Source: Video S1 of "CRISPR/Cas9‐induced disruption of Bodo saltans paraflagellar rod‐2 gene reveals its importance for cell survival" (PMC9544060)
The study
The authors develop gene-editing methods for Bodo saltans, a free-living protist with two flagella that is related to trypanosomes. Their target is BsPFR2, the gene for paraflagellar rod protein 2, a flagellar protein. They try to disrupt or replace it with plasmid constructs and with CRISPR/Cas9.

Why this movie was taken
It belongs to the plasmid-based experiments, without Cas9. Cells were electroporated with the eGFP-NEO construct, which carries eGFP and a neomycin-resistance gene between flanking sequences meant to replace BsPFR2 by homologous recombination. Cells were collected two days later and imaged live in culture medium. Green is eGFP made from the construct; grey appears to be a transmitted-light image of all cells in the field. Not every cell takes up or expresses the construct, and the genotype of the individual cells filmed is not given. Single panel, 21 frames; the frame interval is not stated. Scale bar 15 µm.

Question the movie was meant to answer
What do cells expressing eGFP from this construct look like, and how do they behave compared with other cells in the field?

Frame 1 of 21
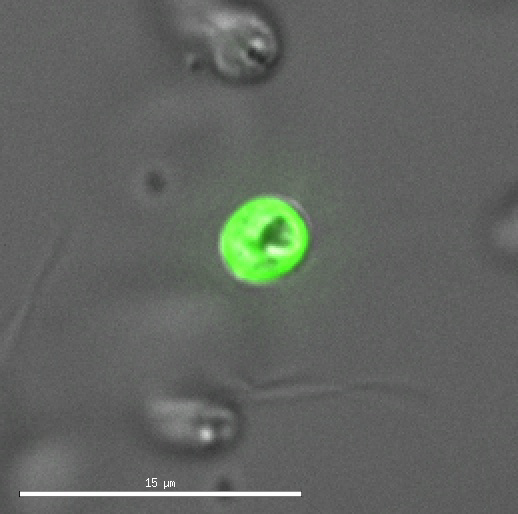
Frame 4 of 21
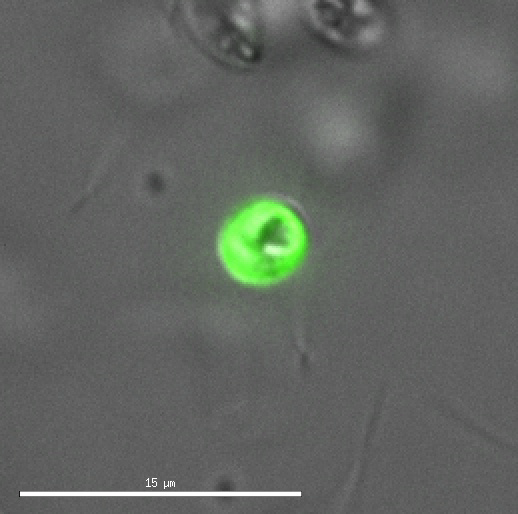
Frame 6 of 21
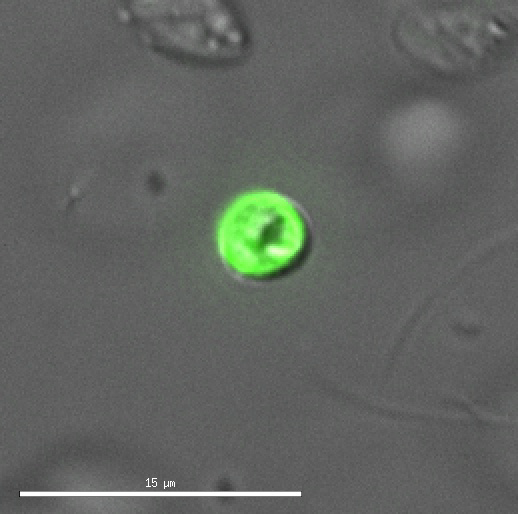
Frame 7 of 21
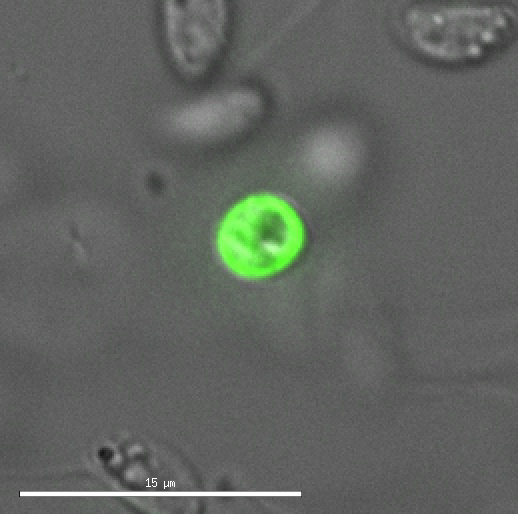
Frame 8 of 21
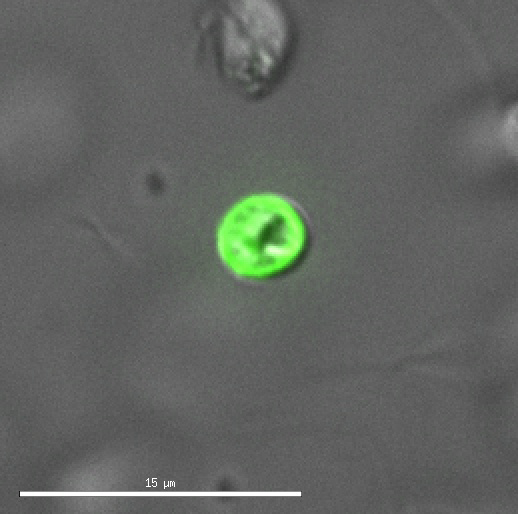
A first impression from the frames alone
The expressing cell goes from nearly still to switching repeatedly between two positions. Seen: in frames 1-5 the cell stays within about 0.2 µm. It shifts slightly in frames 6-8. From frame 9 its eGFP alternates between the starting place (frames 12, 13, 15, 18, 19, 21) and one about 0.6 µm toward the particle (frames 9-11, 14, 16-17, 20), with a repeatable change of internal texture. The particle does not move. Inference: this looks more like a hinge with two preferred poses than free jiggling, and the rocking increases during the movie. A loosening attachment, weak activity of an unseen flagellum, or pushes from neighbours could cause it. A residual beat would mean the cell is not simply inert, which matters for reading its immobility as a PFR2 phenotype.

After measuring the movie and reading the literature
A stuck, round glowing cell starts rocking
One round glowing cell, almost still at first, starts rocking by roughly 0.6 to 0.8 micrometres along one line and is mostly caught near the two ends of its swing, but whether it truly switches between two positions, and what drives it, cannot be decided.

In this movie one rounded eGFP cell, described by the authors as barely moving, is almost still and then begins to rock. That is shown for 1 of 1 cell. Whether it switches between two poses and what moves it are not settled.

After subtracting the drift of the fixed particle, eGFP position has an SD of 0.03 µm in frames 1-5 and 0.27 µm in frames 9-21. The onset is unlikely by chance (permutation p=0.012 in eGFP, below 0.001 in transmitted light) and comes near frames 4-6, earlier than the reader's frame 9. More than 96% of the variance lies on one axis.

The reader's two groups are real in the eGFP: 6 of 13 late frames near the start and 7 of 13 about 0.5 µm away. But each frame also holds a transmitted image, displaced by more than 0.3 µm from the eGFP in 5 of 21 frames, probably because it was exposed at another moment. Those extra positions give conflicting answers. Tracking the internal pattern gives a continuous spread (p=0.69 against one component), and the pattern itself changes gradually. Fitting the outline gives two groups, 5 near and 8 far of 13 (p=0.003 or lower against a normal). I first relied on the pattern and rejected two positions; the outlines do not permit that. Pattern matching confuses tilt with shift, and outline fits can lock onto an inner ring. Even if the outlines are right, a smooth oscillation sampled at random also lingers at its ends and is not excluded (p=0.06-0.21). Two ends are likely; a two-state hinge is not shown.

For the cause, a loosened hold with passive jostling is preferred at about 55%. Thermal motion is large enough in principle for a free cell of this size (calculation) and neighbours crowd the field. Against it, a simple elastic tether would give one central peak, and no relation with local neighbour activity was found. An unseen short flagellum stays possible: T. cruzi amastigotes, once thought inert, beat. No flagellum could be assigned to this cell.

Confined movement of attached cells is known in bacteria, and tethered trypanosomes pivot. What is left is a small description in one cell. With one cell of unknown genotype, no killed or non-PFR2 electroporated control and no frame interval, the movie neither supports nor weakens the reading of its immobility as a PFR2 effect. Faster two-channel recording of several expressing and killed attached cells would decide.

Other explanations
1. Passive cell with two preferred resting poses, i.e. the reader's hinge or two alternating contacts (overlaps with the preferred reading; two discrete poses as such about 30%). FOR: two-peaked eGFP and outline positions. AGAINST: pattern tracking is continuous (p=0.69) and texture is graded; a sampled sinusoid fits as well (p=0.06-0.21 for outline sets).
2. Residual beat of an unseen or very short flagellum (about 25%). FOR: a smooth oscillation also gives two end peaks; one axis; T. cruzi amastigotes beat a short flagellum at about 0.7 Hz (PMC10128032). AGAINST: no flagellum assignable, mean green excess shows only a round halo, rhythm untestable without the frame interval.
3. Pull by a neighbour's flagellum or a thread (about 10%). FOR: flagella pass close in several frames (3, 4, 12, 17, 18). AGAINST: none stays joined across frames; no relation to local activity.
4. Stage drift, focus or channel misregistration as the whole cause (under 3%). AGAINST: drift 0.06 µm along the axis; channels agree within 0.065 µm in 8 of 21 frames. Tilt or focus does alter shading in frames 18 and 21.
5. Light damage as the reason for loosening: untested; no unilluminated comparison. Mean green excess falls about 114 to 99 on a partly saturated display.

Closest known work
Nearest: PMC5491521 (opened). Bacteria on glass held by reversible tethers show confined Brownian movement whose amplitude depends on adhesion, with circular and occasional aberrant position maps. Same: attached body, confined motion. Differs: cocci, amplitude below 250 nm. Left as new: a description in one rounded Bodo cell of an onset of larger, one-axis, two-ended rocking, cause unknown.
PMC9544060 (opened; source): same cell, 'barely moved', no rocking analysed in the passages read.
PMC10032539 (opened): T. cruzi on nanotubules returns near its start after flow and turns about its anchor by flagellar beating; imposed flow and visible flagellum differ.
PMC4992151 (opened): swimming algae displace free 1 µm beads.
PMC10128032 (opened): short beating flagella in supposedly inert amastigotes; analogy for rival 2.
PMC7272336 (opened): PFR1/PFR2 loss removes the PFR in T. brucei and L. mexicana; no rocking of a rounded cell in the passages read.
Searches 16-18 and 25-28 returned no report of this in Bodo.

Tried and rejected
- My first conclusion that two positions are refuted: withdrawn. It rested on pattern matching; outline fits give two groups.
- The claim that the transmitted image lies beyond the far end in frames 18 and 21 by pattern (-1.08, -1.18 µm): reduced to about -0.7 to -0.9 µm by outlines. The difference from eGFP remains, 0.5-0.8 µm.
- Averaging outline and pattern positions: intermediate, p=0.14 alone and 0.007 with eGFP against normal, 0.38 against sinusoid.
- Leaving out frames 9, 14, 18, 21: outline p=0.033 against normal, 0.063 against uniform. Leaving out transmitted 18 and 21 by pattern: both channels p=0.04 normal, 0.35 uniform.
- In-plane rotation: fitted angles 10 degrees or less, no consistent link to position.
- Threshold outline: spoiled by neighbours.
- Lower particle as second reference: its window included the scale bar, not used.
- Exposure order: weak indication only.
- Flagellum of the expressing cell: none assignable.
- p values treat successive positions and the two channels as independent, and several tests were run without correction.

